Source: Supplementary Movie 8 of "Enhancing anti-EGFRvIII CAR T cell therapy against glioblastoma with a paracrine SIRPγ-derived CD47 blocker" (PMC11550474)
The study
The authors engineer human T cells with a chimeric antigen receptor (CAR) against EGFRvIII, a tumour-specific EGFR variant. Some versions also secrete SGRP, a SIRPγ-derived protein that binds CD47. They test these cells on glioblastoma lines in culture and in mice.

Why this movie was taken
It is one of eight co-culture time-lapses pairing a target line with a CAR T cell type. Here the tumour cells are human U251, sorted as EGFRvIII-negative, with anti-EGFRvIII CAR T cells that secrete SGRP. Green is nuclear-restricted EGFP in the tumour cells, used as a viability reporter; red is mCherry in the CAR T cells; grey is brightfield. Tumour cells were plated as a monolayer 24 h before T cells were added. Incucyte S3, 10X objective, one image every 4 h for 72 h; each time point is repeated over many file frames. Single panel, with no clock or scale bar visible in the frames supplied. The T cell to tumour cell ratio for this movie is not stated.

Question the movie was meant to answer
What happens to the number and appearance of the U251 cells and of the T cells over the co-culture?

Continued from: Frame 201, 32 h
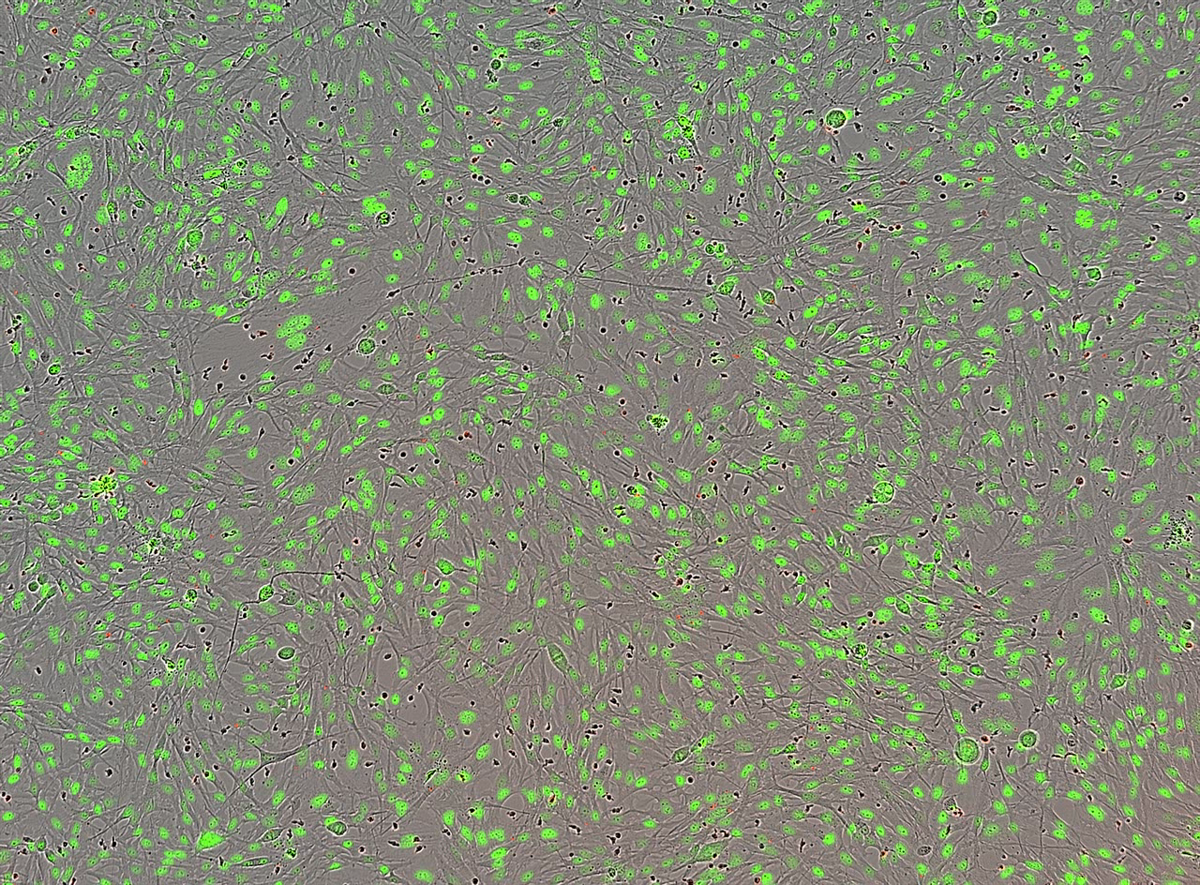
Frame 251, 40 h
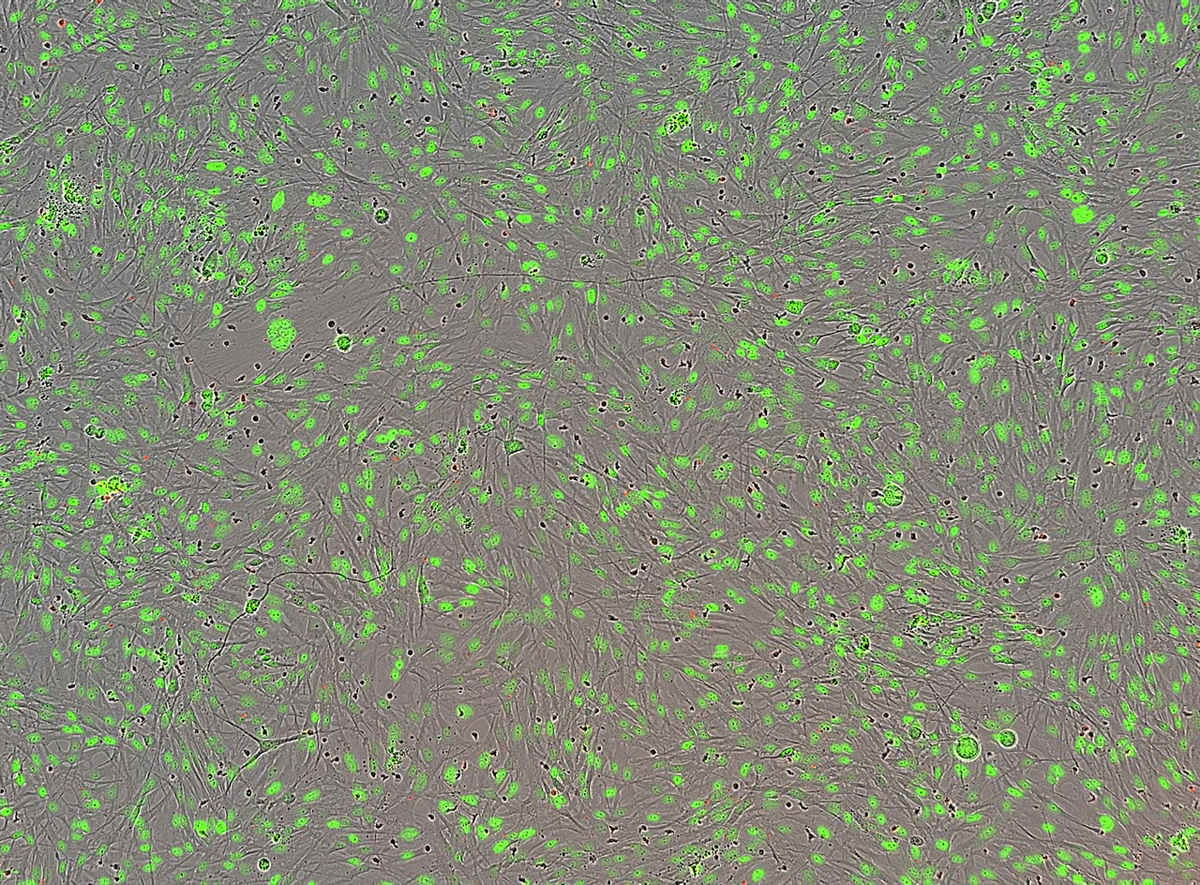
The U251 population has stopped growing: EGFP-positive nuclei level off around 36 h and are no more numerous at 40 h, as expected of a crowded layer. It keeps its streaming alignment, but scattered deaths are now more noticeable. The clearest is the upper-left giant cell: its lobed nucleus is still intact at 36 h, but by 40 h it has broken into EGFP-positive clumps among dark granules. Fragmentation within one 4 h interval fits apoptosis or failed mitosis, to which polyploid cells are prone. T cell killing is possible, but no T cell cluster surrounds it beforehand. Granular debris also spreads through the crowded area nearby, where a refractile mass was already breaking up.

The giant cell in the gap shows that the culture is not hostile to all such cells: it keeps EGFP and its broad thin sheet while its two nuclear groups gather into one compact cluster. The knobby mass still holds EGFP about 20 h after it appeared, so retained EGFP overestimates viability.

The T cells remain small, scattered and still declining, with sparse mCherry. Without expansion or activation clusters, crowding and spontaneous death explain these losses at least as well as CAR killing.

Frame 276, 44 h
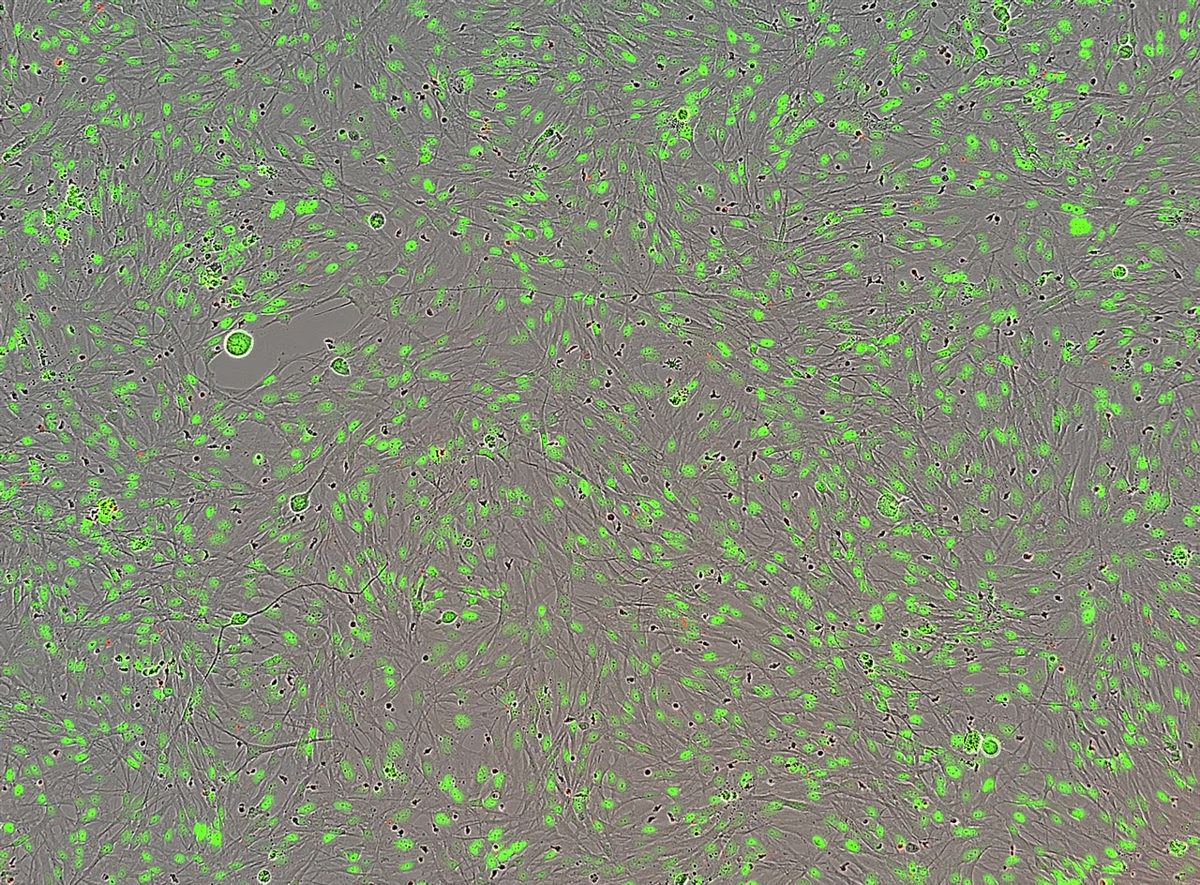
The giant cell in the gap has let go of its sheet and rounded up within one 4 h interval. Its broad cytoplasm has contracted into a smooth, refractile sphere at the left end of the space, leaving bare substrate bordered by neighbouring cells. This confirms that its thin body had been covering the gap. EGFP now fills most of the sphere instead of a distinct lobed nucleus, as expected if nuclear envelopes broke down at mitotic entry, although a rounded cell seen from above could look similar. The smooth outline and retained EGFP argue against advanced apoptosis, but early death or detachment remains possible. No T cell cluster surrounds it, so CAR killing is an unlikely cause. Just beside the sphere lies a small granular body with faint EGFP, either a strand the giant left behind or a neighbour it has uncovered.

At lower right, the larger of two neighbouring round cells has become a granular mass, probably another isolated death, while its partner stays round. Elsewhere, U251 cells remain dense and aligned with EGFP-filled nuclei, and T cells remain small, scattered and fewer, without expansion.

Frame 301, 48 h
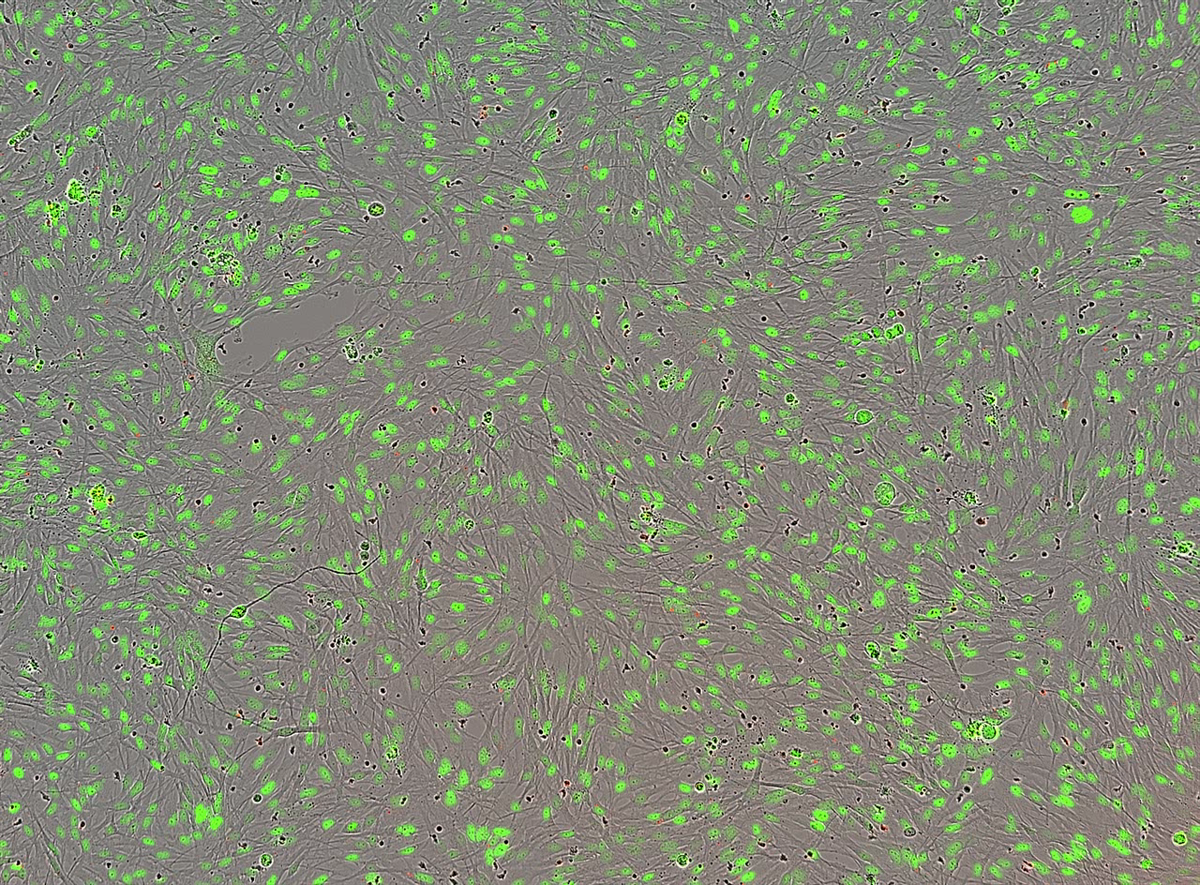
The rounded giant cell has left its sphere state within 4 h without leaving an obvious corpse. A flattened, granular cell now lies at the left edge of the gap, with faint EGFP speckled through its body and no distinct nucleus. It may be the giant respreading: exit from mitosis without division often leaves many micronuclei (seen in other cancer cells, PMC7215480), which would explain the scattered EGFP, although leaky nuclei in a damaged cell would look similar. It could instead be the faintly speckled body already beside the sphere at 44 h, if that was a neighbour, with the giant itself detached. The gap stays bare but is slightly narrower, as bordering cells edge in.

Scattered death continues: the rounded cell just right of the gap has broken into granular, refractile bodies, and a bright mass at upper left has become more compact and refractile. The knobby mass persists, still EGFP-positive.

Against these losses, U251 cells remain dense and aligned with EGFP-filled nuclei. The T cells stay small and scattered, with roughly a third of the 4 h number still visible, so after two days there is no sign of sustained CAR activation or widespread killing.

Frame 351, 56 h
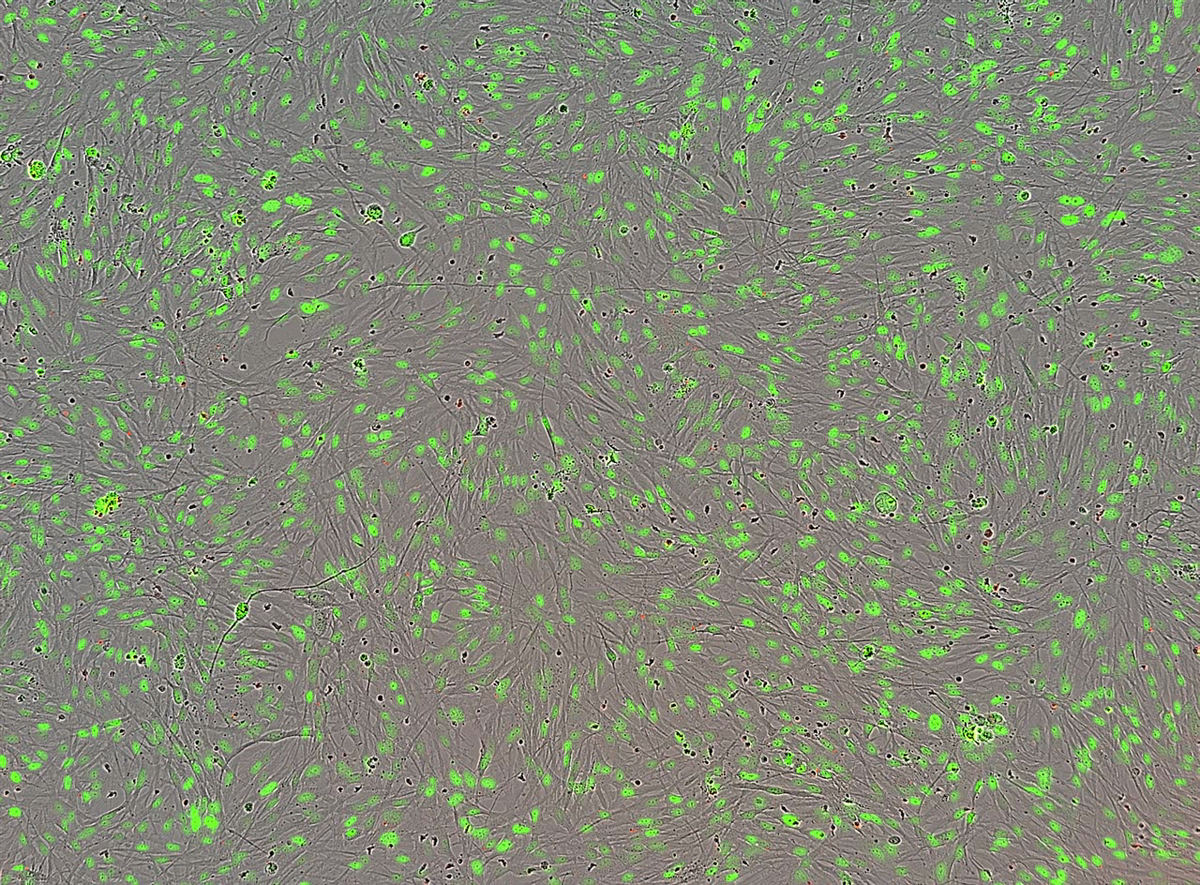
The U251 cells keep dividing and closing space beside the T cells. At right, a cell with a large, bright, lobed nucleus rounds into a smooth sphere with condensed, patchy EGFP by 52 h; by 56 h two bright flattened nuclei lie there, with a smaller one between. This sequence fits mitosis and respreading, perhaps with uneven or multipolar chromosome segregation, as polyploid cells often show. It makes mitosis more plausible for the earlier giant cell in the gap.

The speckled cell at the left edge of that gap is still there: by 52 h it has flattened into a broad, thin sheet dotted with faint EGFP, and it keeps that form at 56 h without a distinct nucleus. Staying attached and spread suggests it is alive, though its nuclear contents look dispersed. It covers the left of the gap while neighbours extend across the rest and nearly close it, so the substrate was vacated rather than cleared by killing.

Deaths still accumulate singly: the remaining round cell at lower right breaks into EGFP-positive clumps and granules, whereas another large round cell above it stays intact. The knobby mass also persists. T cells remain small and scattered with sparse mCherry, their numbers still falling, so there is still no sign of expansion or CAR-driven killing.

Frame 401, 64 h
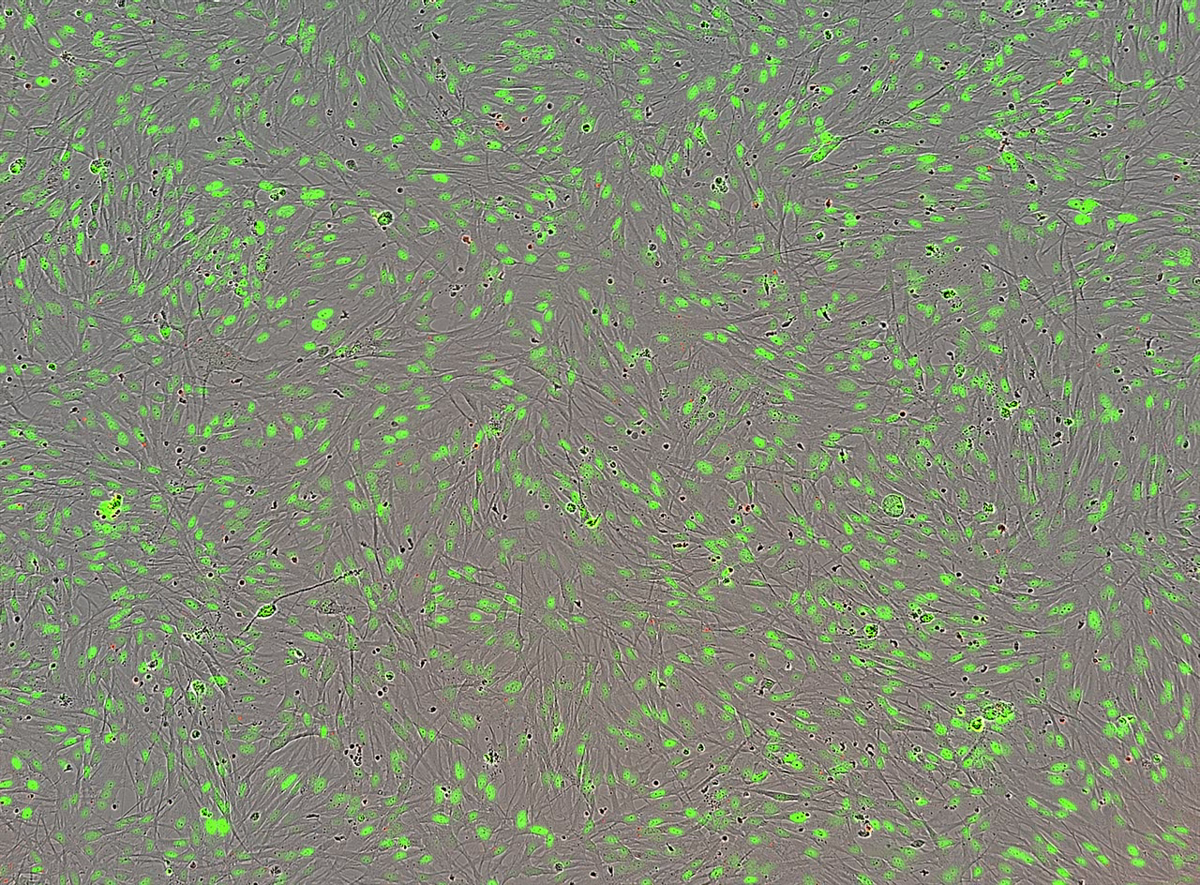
The U251 cells now form an almost continuous layer, so the former gap is closed. After 64 h with the T cells their EGFP-positive nuclei remain dense, but detectable nuclei have slipped about a tenth below their 36 h peak. Growth has given way to slow loss, or to nuclei dimming or overlapping; contact and nutrient limits are probable causes. The speckled cell still lies spread where the gap was, without a distinct nucleus.

Death still comes in single cells. In the crowded right-hand area, one EGFP-speckled granular body is evident by 60 h and a second has appeared just above it by 64 h, with fine debris between them. No T cell cluster surrounds them, so spontaneous death or failed mitosis fits at least as well as killing. The large round cell below them stays smooth and patchily EGFP-filled, so it is stalled rather than disintegrating.

At upper right, a group of large, bright nuclei draws closer together, which would fit a multinucleate cell or adjoining daughters.

The T cells remain small, scattered and sparsely mCherry-positive, and only about a fifth of the 4 h number is visible; some still change shape and position, but none form activation clusters or visibly expand.

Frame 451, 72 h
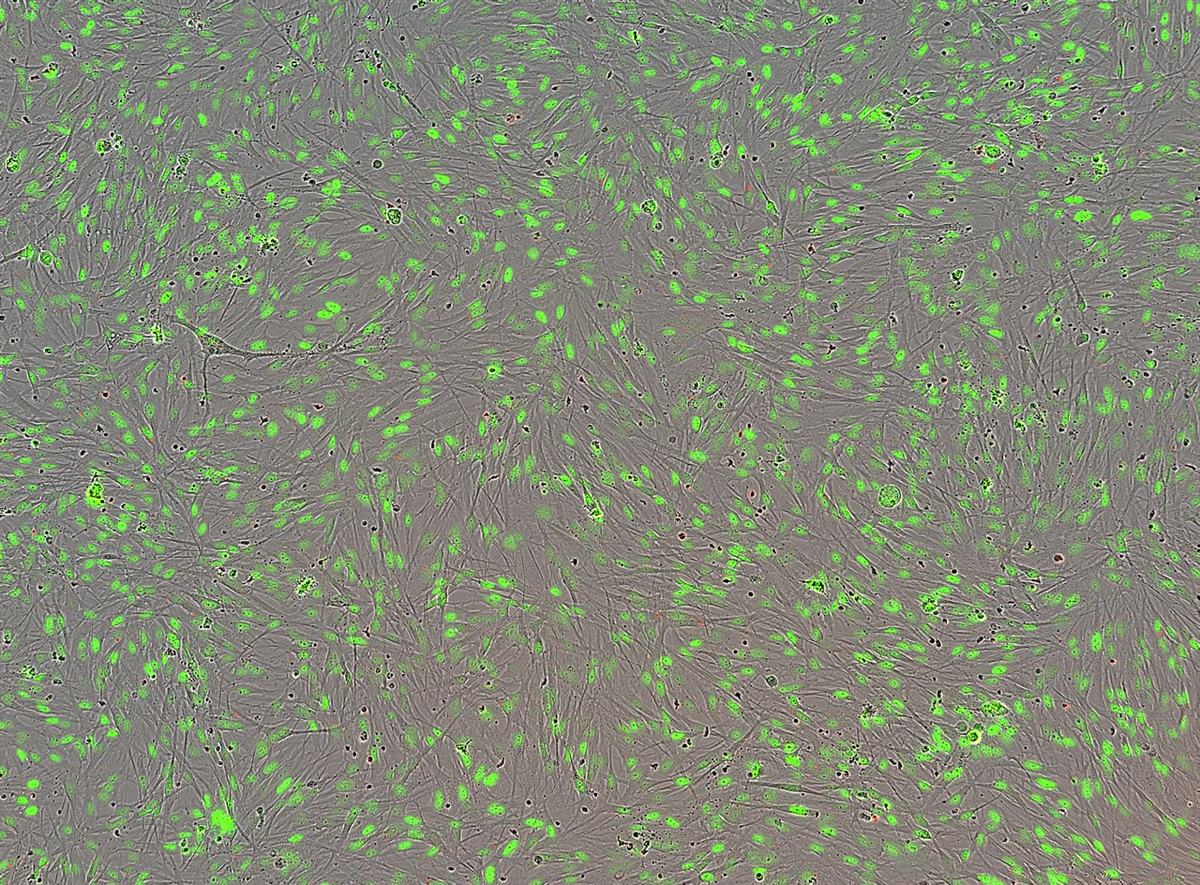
The U251 population ends the 72 h as a dense, aligned, nearly continuous layer, so the tumour cells survive beside these T cells. EGFP remains in most nuclei, which are still about 1.8 times as numerous as at 0 h, though slightly below their 36 h peak. The result fits a CAR without enough antigen to sustain killing, although without tumour cells grown alone slower growth cannot be excluded.

Single-cell losses continue. In the crowded right-hand area, the upper of the two granular bodies is still compact at 68 h and scatters into fragments by 72 h, while the lower one persists and the large round cell below them remains intact. At left, the speckled cell that had lain flat since the gap closed contracts by 72 h into a branched body with thick, sharply defined processes, perhaps retracting or beginning to die.

One tumour cell at upper right becomes refractile at 68 h and rounds up by 72 h with mCherry-positive cells against it; T cells were already beside it at 64 h. Contact before rounding makes it the best candidate here for a local T cell attack, but mitosis or stress would also fit. Overall, the T cells remain small and scattered, at less than a fifth of the 4 h number in view, without activation clusters or visible expansion.

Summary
An anti-EGFRvIII CAR normally clusters on its antigen, triggering granule release, cytokine secretion and T cell division. These U251 cells were sorted to lack EGFRvIII, and the secreted SGRP had no added phagocytes to help. At 0 h the tumour cells formed an incomplete monolayer among many small, round T cells. By 4 h many T cells had become elongated and motile, which needs no CAR signal. The U251 cells divided, with chromosome plates visible in rounded cells at 4 and 16 h, filled most gaps by 12 h and were nearly confluent and aligned by 32 h. Their nuclei doubled by 36 h, then slipped about a tenth by 72 h, probably through crowding, nutrient limits or dimming. A giant cell rounded up at 44 h, baring substrate that neighbours and a speckled flat cell had covered by 64 h. Isolated tumour cells died, especially from about 28 h, without spreading zones of loss. At 72 h the layer was dense and EGFP remained in most nuclei. T cells never formed large clusters or visibly expanded, and dwindled steadily from 8 h.

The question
The U251 cells increase about twofold between 0 and 36 h, then hold with a slight decline. They change from spread cells with gaps between them to crowded, aligned spindles, with only scattered deaths. Visible T cells stay small and fall to about half by 32 h and under a fifth by 72 h of their 4 h number; death, detachment or concealment among tumour cells could explain it, and crowding makes the exact fraction uncertain. A companion U251 co-culture with T cells lacking SGRP follows nearly the same course (1.9-fold by 36 h, then about 11% lower, T cells also falling), so SGRP shows no obvious toxicity to tumour cells. In a companion with an SGRP-secreting arm, presumably on the antigen-positive line, EGFP-positive nuclei fall by about three-quarters, the mCherry-positive area rises about sevenfold by 24 h, and large mixed clusters form. So the same imaging can reveal killing and expansion, and neither occurs here on that scale. Antigen dependence is therefore the likely explanation, but one field per condition and no tumour-alone control leave weak killing or slowed growth possible.

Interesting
Giant cells with lobed or multiple nuclei moved, rounded up or fragmented. One round giant at 0 to 4 h probably spread flat at upper left by 12 h, then fragmented by 40 h. After the giant in the gap rounded, a flat cell with speckled EGFP and no distinct nucleus lay beside its site from 48 h and contracted at 72 h. It may be the same cell after failed division, or an uncovered neighbour. DNA staining, a membrane label and minute-scale imaging with labelled histone would separate these.

A knobby, probably dead mass on the left kept EGFP from 20 h to 72 h, often with mCherry-positive cells stuck to it. EGFP may therefore outlast viability and hide some deaths. I am moderately confident. Annexin V, a caspase reporter and a membrane-impermeant DNA dye would show the lag.

A large round cell at right stays in almost the same place from about 16 h to 72 h, far too long for normal mitosis. It could be arrested, senescent or lodged inside a neighbour. Persistence is clear; its cause is a guess. Phospho-histone H3, lamin and senescence staining, with confocal membrane imaging, could separate these.

